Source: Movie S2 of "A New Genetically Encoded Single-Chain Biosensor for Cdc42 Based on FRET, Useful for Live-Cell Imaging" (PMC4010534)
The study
The authors build a single-chain FRET biosensor for the small GTPase Cdc42 (mCerulean donor, circularly permuted mVenus acceptor, full-length wild-type Cdc42 at the C-terminus) and test it in HEK293 cells, mouse embryonic fibroblasts and macrophages.

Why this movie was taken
It is a second example of a live, unstimulated mouse embryonic fibroblast (MEF/3T3 tet-OFF line with inducible wild-type biosensor) on glass coated with 10 µg/ml fibronectin. Left: ratio of FRET to mCerulean emission in pseudocolour, from black/purple (1.0, low) to red (1.31, high); a higher ratio reports more active Cdc42. Right: grey transmitted-light view of the same cell, which looks like DIC (the caption does not name it). Widefield, 40×, 2×2 binning. One frame every 10 s; stated duration 10 min (the file has 56 frames, about 9 min at that interval); replay 5 frames/s. No clock is printed. Scale bar 10 µm.

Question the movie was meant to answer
How is Cdc42 activity distributed in the cell over time, and how does it relate, if at all, to changes in cell shape?

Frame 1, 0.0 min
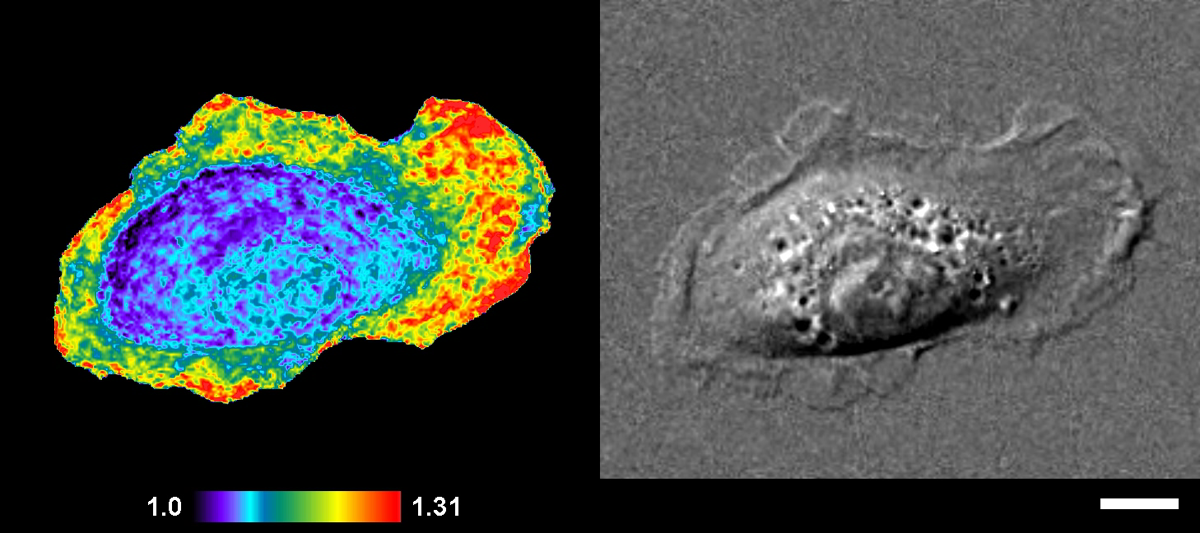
This fibroblast is spread on fibronectin, with a thick body holding the nucleus and many vesicles or vacuoles, surrounded by a thin lamella that widens into a broad lobe at one end. Cdc42 works as a membrane switch: GEFs load it with GTP, GAPs return it to GDP, and RhoGDI holds inactive Cdc42 in the cytosol. Active Cdc42 engages effectors such as N-WASP and PAK, promoting actin assembly and polarity. The sensor carries full-length wild-type Cdc42 at its C-terminus, so its lipid-modified tail should remain available for membrane targeting and GDI binding. Without added stimulus, the movie asks whether activity follows the cell's own shape changes.

Cdc42 activity is already graded: the ratio is low over the cell body and high in the peripheral lamella, especially across the broad lobe. The lobe is not uniform; high patches lie both at its margin and several micrometres behind it, while the ratio dips where transmitted light shows a thick fold, probably a ruffle, at its tip. Inactive cytosolic sensor probably dilutes the signal in the thick body, and widefield blur or weak edge signal could exaggerate the contrast. The lobe looks like a leading lamella, but one frame cannot show whether it is advancing.

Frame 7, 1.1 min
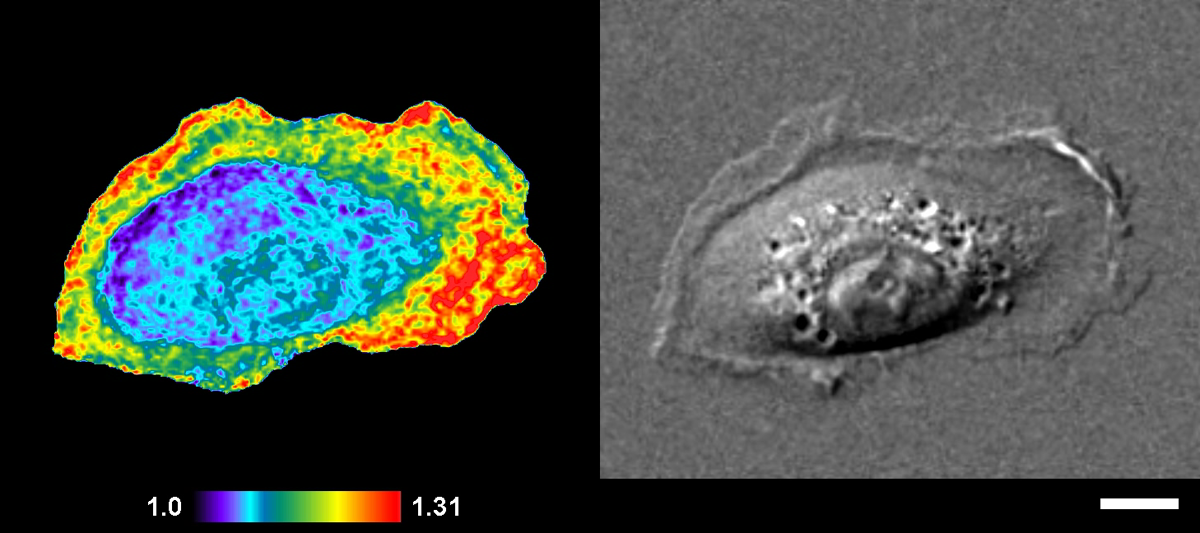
The fibroblast is reshaping its lamella rather than advancing the whole broad lobe. The lobe's upper flank pulls in by two or three micrometres, while its lower flank pushes out by about two and stays rich in active Cdc42. The notched margin of the upper flank toward the opposite end also fills in, with a high ratio along much of its new rim. On the lower side near that end, by contrast, a flap starts to withdraw after 0.5 min, and its ratio sinks from high to intermediate or lower as it goes.

On the lobe's upper flank the order is informative. By 0.4 min a sharp ridge stands up, probably lamellipodium lifting off the fibronectin as a ruffle, yet the margin outside it stays high until about 0.5 min. The ratio then falls, leaving a lower band beside the ridge by 1.1 min. Loss of adhesion signalling or GAP activity could lower Cdc42 there, but inactive sensor in the thick fold could also dilute the signal. The advancing lower flank was already high at the start, so high activity accompanies protrusion here without showing that it triggers it.

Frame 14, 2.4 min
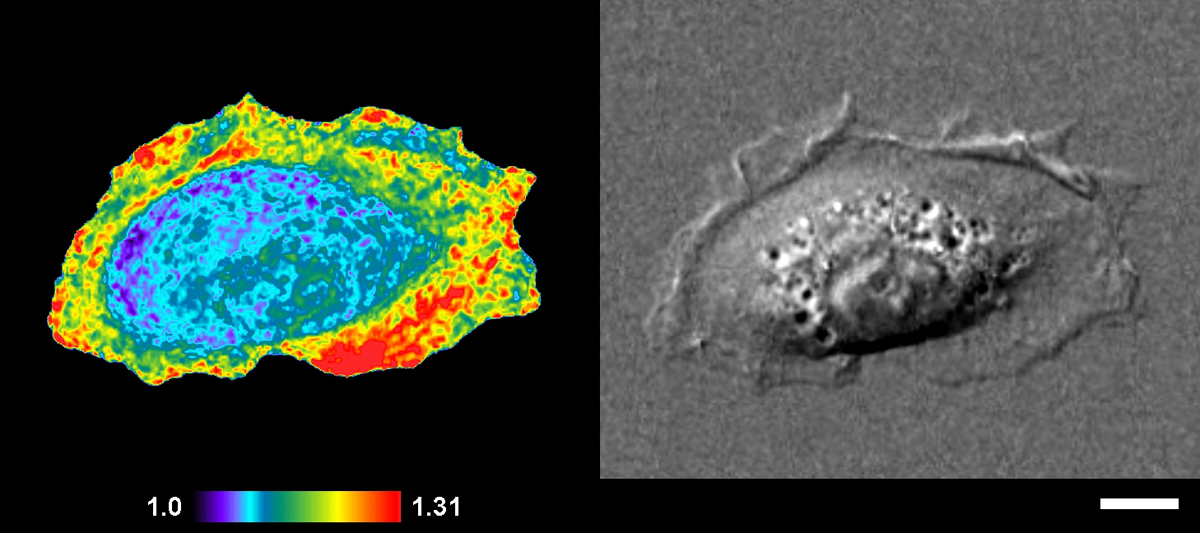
The fibroblast is shifting its zone of active Cdc42 along the lamella, away from the lobe's tip and onto the lower flank beside the body. The tip barely moves but loses its high ratio from about 1.8 to 2.2 min, as small folds appear there. On the lower flank, the high zone condenses into a solid patch and the margin bulges out by a few micrometres. Activity and edge shift together at this sampling, so GEF activation could drive the protrusion, or fresh adhesion and actin could sustain activation.

High Cdc42 activity is not required at every advancing edge: at the opposite end's lower margin, a ridge flattens from about 2.0 min and a thin sheet spreads with only an intermediate ratio. Rac could be driving actin assembly there, but this sensor cannot report it.

On the upper flank, the low-ratio band follows the ridge inward, favouring a link to the fold itself, through dilution or local inactivation. Pointed projections left outside it are probably retraction fibres.

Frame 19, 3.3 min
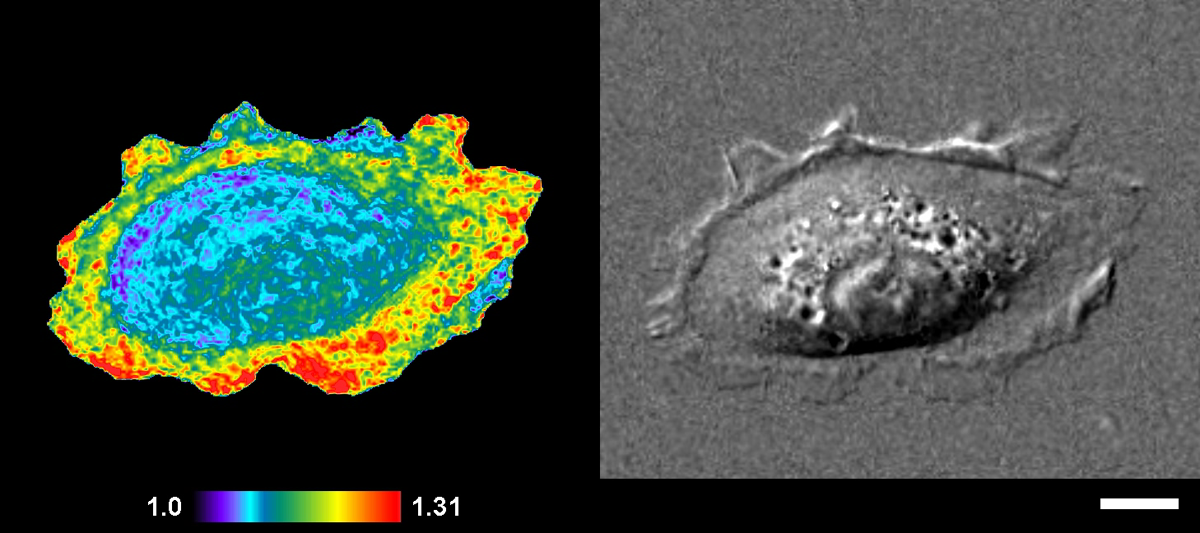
The fibroblast keeps spreading its lower side while its upper flank collapses: the lower margin beside the body gains another two or three micrometres, whereas the upper flank retracts into a scalloped edge, leaving pointed remnants outside the ridge. This is not a simple switch of polarity, because the lobe's upper corner also pushes out by about a micrometre and becomes high from about 2.9 to 3.1 min. The lower-side sheet near the opposite end, which began spreading at an intermediate ratio, rises to a high one from about 2.9 min. Cdc42 activation therefore follows the start of protrusion there, as expected if new integrin contacts recruit GEFs; it may sustain spreading rather than initiate it. Beside the body, the solid active patch starts to break up after 2.9 min, as its edge stops advancing but before it retracts.

At the lobe's lower corner, a fold rises by 2.5 min and the ratio drops with it, within sampling; the corner then pulls inward. On the upper flank, the ratio beside the ridge falls below that of the much thicker body. Thickness dilution alone now looks insufficient, favouring local inactivation, perhaps by GAPs, although a moving fold could create a ratio artefact.

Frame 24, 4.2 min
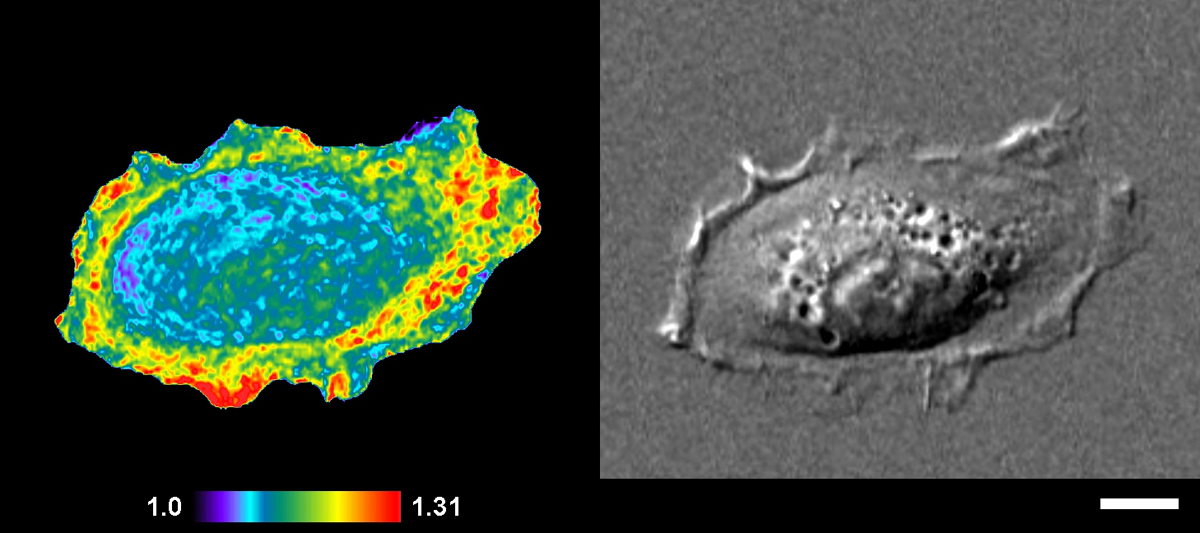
The fibroblast is passing its zone of active Cdc42 along the lower margin, from the lamella beside the body to the neighbouring bulge nearer the opposite end. The zone that began at the lobe has now moved most of the way along the lower side, and protrusion moves with it, as expected of a lateral protrusion wave; such waves are known to circle spreading cells (PMC3914813). Beside the body, the margin has stopped advancing before its patch loses its outer part at 3.6 min and splits; the edge then begins to withdraw, leaving a spike and a narrow remnant. Activity here falls after advance ends and before clear withdrawal, so it could be a cause or a consequence of stalling. The neighbouring bulge meanwhile advances by one or two micrometres and reaches its highest ratio.

The lobe's upper corner drops from high to very low activity between 3.5 and 4.0 min as a fold thickens there. On the upper flank, the opposite happens: part of the ridge flattens and a thin rim shows patches of higher ratio, suggesting that low activity is reversible. However, folds at the lobe's tip and opposite end keep intermediate to high ratios, so folding alone does not dictate a low signal. This further weakens simple thickness dilution and favours local differences in GEF or GAP activity.

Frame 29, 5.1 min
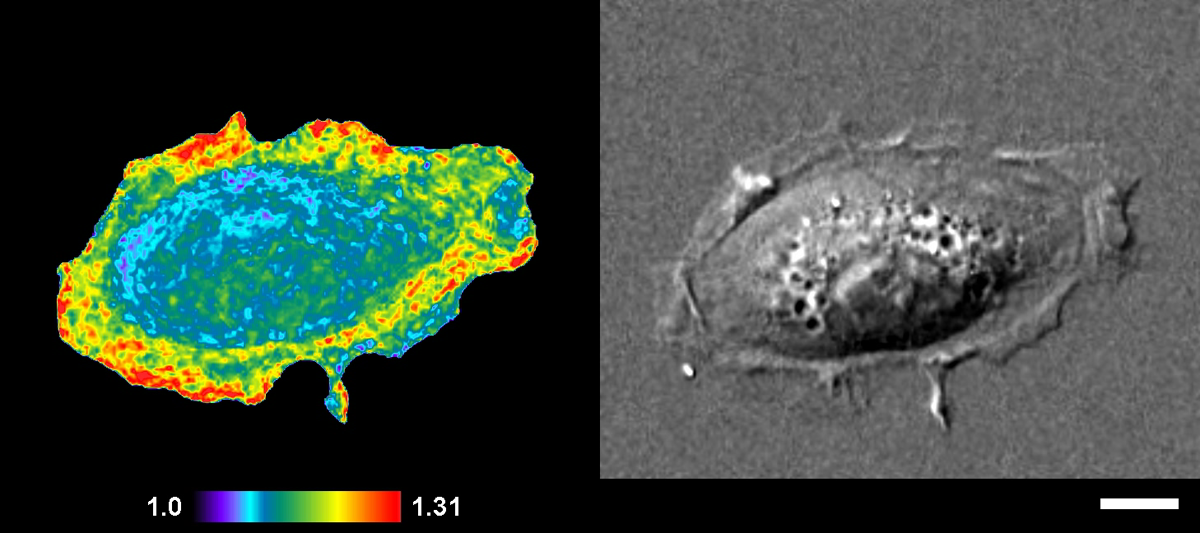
The fibroblast is re-spreading the upper flank it had retracted. The scalloped ridge there largely flattens by about 4.5 min, apart from a thick knot near the opposite end, and thin lamella fills the notches, advancing by up to about three micrometres. Cdc42 activity reappears at the rim near the lobe by 4.4 min, then becomes high along much of the flank by 4.7 to 4.9 min. Protrusion and activation may reinforce each other through fresh adhesion and actin assembly. On the lower side, the travelling active zone reaches the opposite end's corner; the sheet there starts broadening before its ratio becomes high, again showing that high activity can lag spreading.

The margin this zone has left behind is still withdrawing: the lower remnant beside the body narrows into a retraction tether, with a low-ratio neck. The lobe's tip also falls to a low ratio as folds gather, while its upper corner recovers to intermediate as its fold flattens. These opposite changes strengthen the link to folding, but leave local inactivation and a fold-related ratio artefact unresolved.

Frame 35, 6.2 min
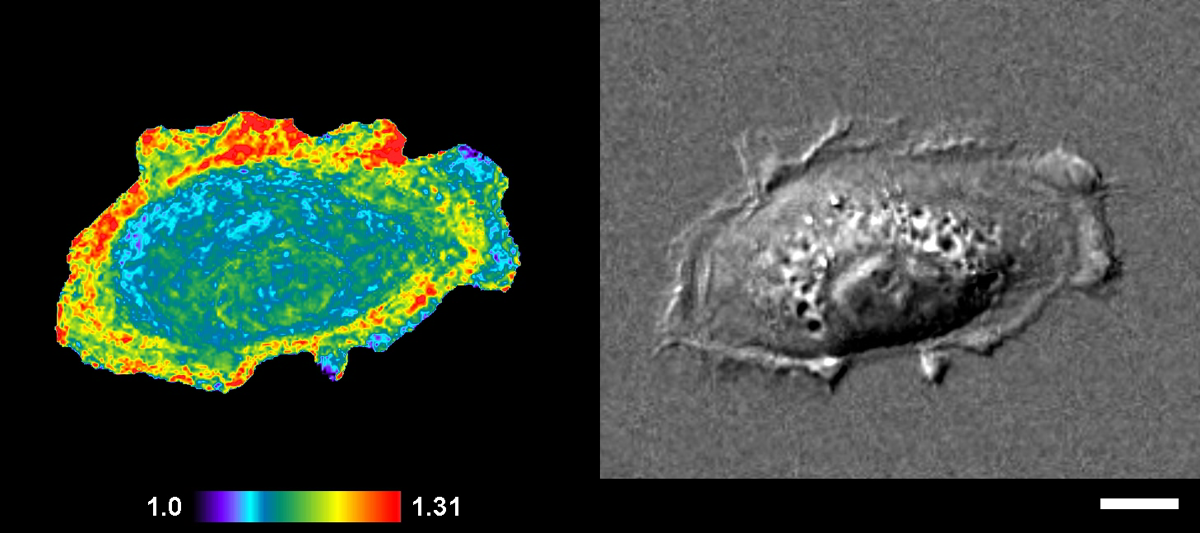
The fibroblast is rebuilding its upper flank while it dismantles the lobe's tip and parts of the lower side. Along the upper flank the sheet pushes out by a micrometre or two, fills a notch, and carries strongly active Cdc42 over a widening zone. Toward the opposite end, the thick knot thins from about 5.5 min into a narrow fold. The lamella beyond it spreads and rises to a high ratio together, within sampling, as the active zone rounds that end of the cell.

The tether's ratio drops by 5.5 min while it is still extended; it then shortens by several micrometres after 5.8 min, probably by losing its hold on fibronectin and being pulled in by myosin. So thin a strand gives weak signal, however. The lower margin near the opposite end stopped advancing before its high rim faded at about 5.5 min, as a fold formed along it, and it then drew back by about two micrometres. Falling Cdc42 therefore marks the end of protrusion here at least as much as it foreshadows withdrawal.

At the lobe, the upper corner's recovery was brief: it thickens again from 5.6 min, its ratio drops to very low, and the tip recedes by one or two micrometres.

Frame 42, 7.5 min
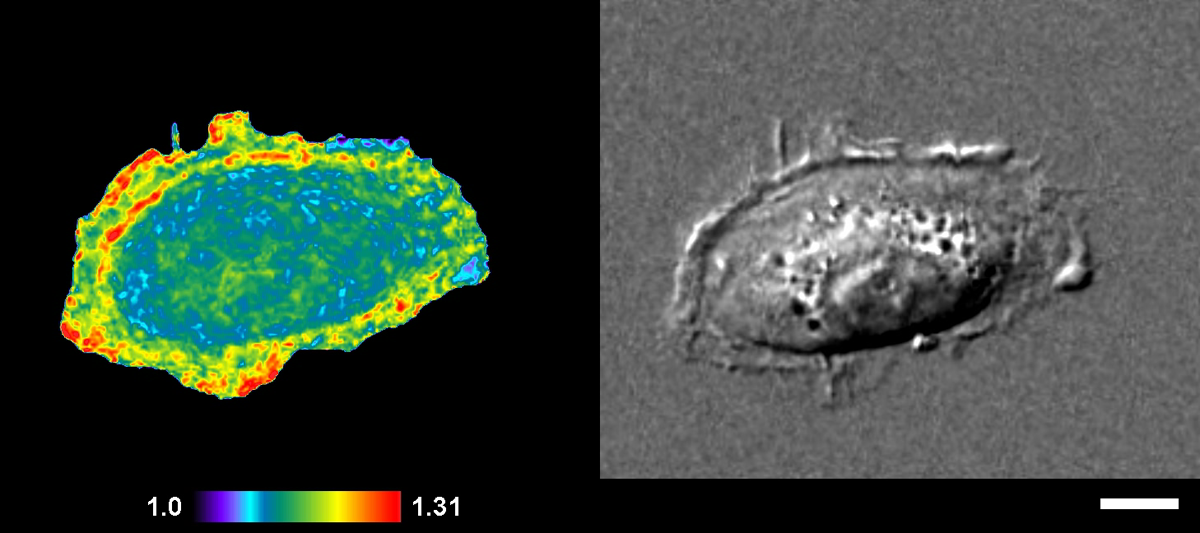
The fibroblast is losing its broad lobe and folding back the upper flank it had just rebuilt, while the lower margin near the opposite end spreads. The lobe makes the largest movement: its tip recedes by about three or four micrometres at a persistently low ratio, and most of the cell's loss of spread area comes from this end. Its upper corner thins and recovers to an intermediate ratio, while a compact low-ratio knot remains at the lower corner.

On the upper flank a fold is already present by 6.2 to 6.4 min. The outer sheet's ratio then falls, the edge becomes scalloped and spiky by 6.9 min, and by 7.1 min a thick ridge carries a low-ratio rim; the outline itself pulls in by only about a micrometre. Folding therefore precedes or accompanies the loss of signal, so this is not good evidence that Cdc42 inactivation starts the withdrawal. Just behind, an active band persists, so the change is confined to the margin.

Toward the opposite end, the ridge lies along a lower stripe between two high bands, which keeps a fold-related ratio effect plausible.

On the lower side, the tether shrinks to a knob. The neighbouring ridge flattens, and the bulge broadens by about two micrometres as its ratio rises by 7.1 min, together within sampling.

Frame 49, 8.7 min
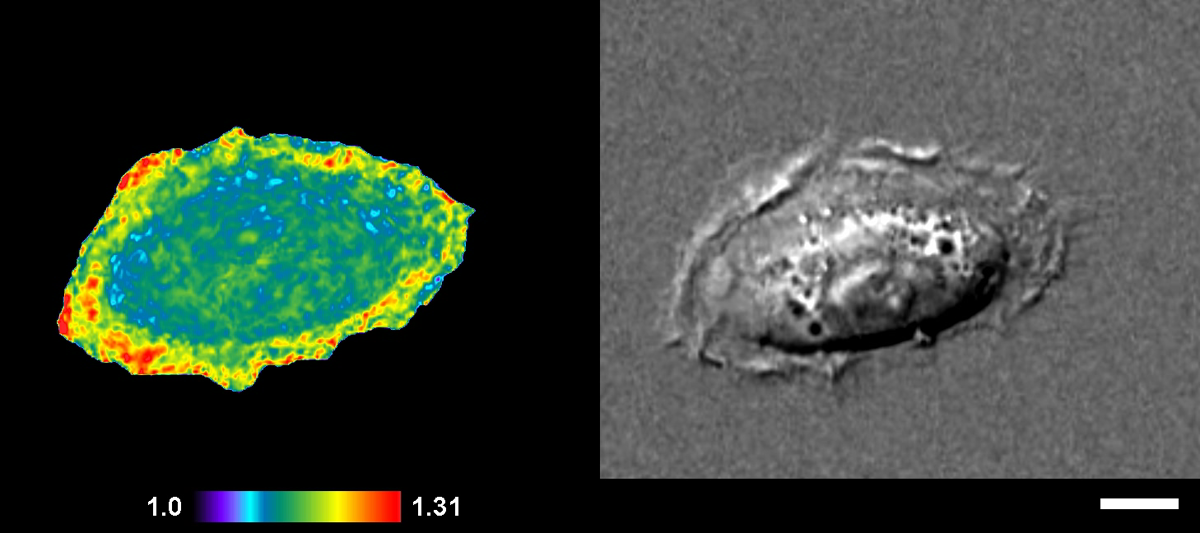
The fibroblast is drawing its margin into a more compact outline, and its peripheral Cdc42 activity becomes unusually even, with few strongly active patches left by about 8.2 min. Withdrawal does not require low activity throughout. On the upper flank, a high-ratio protrusion narrows to a point by 7.6 min while its tip stays active; only at 7.8 min does a low stripe appear beside a new fold, and the projection then shortens. The lower bulge is mixed: its broad active patch shrinks by 7.8 min, before the flanks draw in by 8.4 min, yet the remaining rim stays high until 8.5 min. Myosin tension or failing adhesion could retract an edge that is still active.

At the lobe, the lower-corner knot flattens and its very low ratio lifts, though only to a low-intermediate level, by 8.4 min even as the tip recedes, so the lowest signal again follows the fold more closely than retraction. At the opposite end's lower corner, a strong active patch builds by 8.4 min while the edge advances by only about half a micrometre, probably reflecting local GEF activity that other factors keep from driving protrusion.

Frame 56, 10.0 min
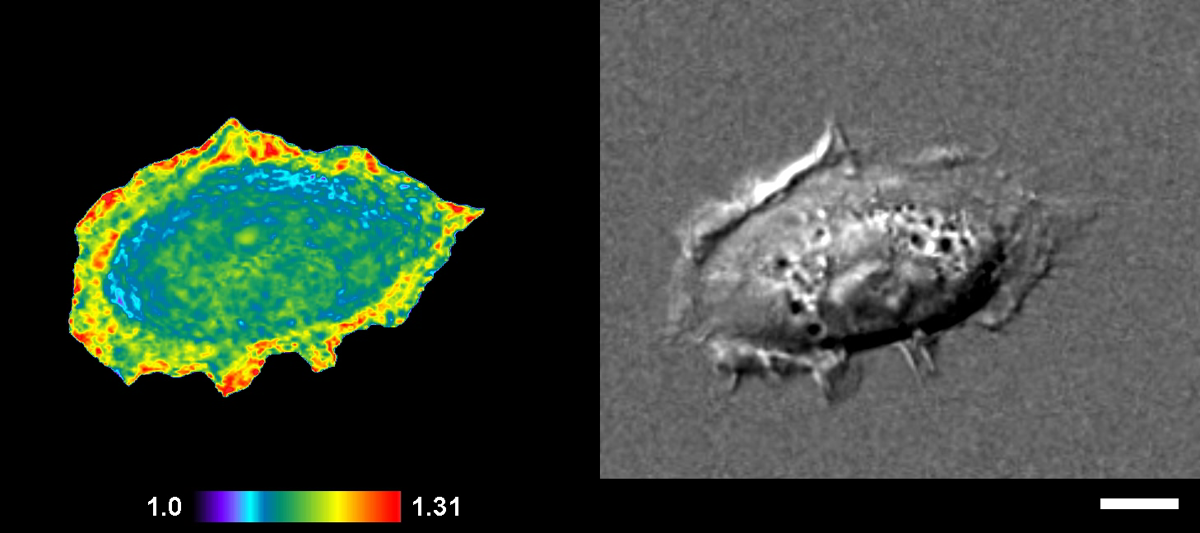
The fibroblast ends the movie still remodelling its margin locally, with no lasting front. On the upper flank toward the opposite end, the sheet bulges out by about a micrometre with a strongly active rim by 9.1 min. A ridge then thickens along it by 9.5 min, probably as a ruffle, and stays within one or two micrometres of where it arose, with a lower stripe between two high bands. The lamella outside keeps active Cdc42, so ruffling does not shut it off across the sheet. A similar ridge thickens along the lower margin near that end. Beyond the pointed projection of the upper flank, the low rim recovers as its fold flattens, with little advance.

On the lower side, the old tether's knob sends out fine spikes from about 9.6 min. Outward growth suggests filopodia, a known output of Cdc42, though membrane may be re-extending along old adhesions. The neighbouring projection becomes highly active by 9.5 min while sharpening, and the margin beyond it pushes out by about a micrometre. The lower corner's active patch disperses by 9.1 min with little protrusion.

Over the whole movie, advancing stretches of margin usually carry more active Cdc42 than withdrawing ones, and the activity trails edge speed by about 20 s. It therefore reports recent protrusion better than it forecasts the next move.

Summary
Cdc42 switches between inactive GDP-bound and active GTP-bound states under GEFs, GAPs and RhoGDI, and the active form engages effectors that build actin. In this unstimulated fibroblast, active Cdc42 stays higher in the thin lamella than over the nucleus and thick body, while the lamella continually reorganises. The main pattern is a travelling one: a zone of high Cdc42 activity leaves the lobe in the first two minutes, moves along the lower margin, reaches the opposite end by about 5 min and rounds it by about 7 min, covering roughly 90 µm at about 15 µm/min. Protrusion moves with it, and the margin behind stalls, folds and often withdraws. The lower flank bulges by 2.4 min, loses its active patch from 3.6 min, and leaves a tether that collapses after 5.8 min. The upper flank folds and withdraws from about 0.4 to 3.3 min, re-spreads with a high rim by 4.7–4.9 min, then folds back modestly by 7.1 min. The broad lobe is withdrawn, mainly after 5 min, and the cell loses about a third of its spread area (about 1,780 to 1,210 µm²). New bulges and fine spikes appear after 9 min, but no lasting front forms. Adhesion, actin assembly and myosin tension probably set the edge movements together with Cdc42, but none was measured.

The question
The movie answers it well for distribution and partly for shape. Activity is peripheral, patchy and redistributed over tens of seconds to minutes. It is clearly related to edge movement: around the perimeter the outer 2 µm's ratio follows edge speed (correlation about 0.67, with activity lagging by about 20 s). Advancing margin was above the median ratio about three quarters of the time, retracting margin about one quarter. Other studies also report that edge velocity peaks before Rac1 and Cdc42 activity (PMC10297213). The link is not strict: an active projection narrows at 7.6 min, and an active patch at 8.4 min produces little protrusion. Elsewhere, Cdc42 stayed active during fibroblast retraction induced by PDGF (PMC4766498). The study's other unstimulated fibroblast shows the same order much more weakly. The lag suggests that Cdc42 reinforces or responds to protrusion at least as much as it starts it, but without perturbation the movie cannot establish cause, and folds on withdrawing margin may lower its ratio artificially.

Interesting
The travelling zone is the clearest puzzle. Excitable actin and GTPase feedback is my preferred guess, because lateral protrusion waves are known in spreading cells (PMC3914813). Imaging Rac1 and Cdc42 together, with acute Arp2/3 or integrin inhibition, would show whether the signal, the actin or the adhesion carries the wave.

The body's ratio rises, fastest early, from about 1.07 to 1.14, while the outer few micrometres hold near 1.18–1.20. A smaller rise occurs over the cell body in both other movies of the study, so it recurs under imaging. Cdc42 could be activating in the body, perhaps from light stress; unequal bleaching could also contribute, although a uniform shift alone should raise the margin too. A GTP-binding-deficient sensor under identical illumination, with bleaching controls, would separate these.

Low ratios often follow folds and recover as folds flatten (3.5–5.1 and 7.8–8.4 min), though some folds stay active. Local GAP activity is possible, but motion between channels or thickness is equally plausible. Simultaneous two-channel confocal imaging, with the same control sensor, would test this.

The body's vacuoles become fewer and regroup into clusters by 10.0 min. I am moderately sure, because focus may hide some. They could be macropinosomes or lysosomes fusing or shrinking; dextran uptake and LAMP1 labelling, with unilluminated controls, would identify them and test for phototoxicity.

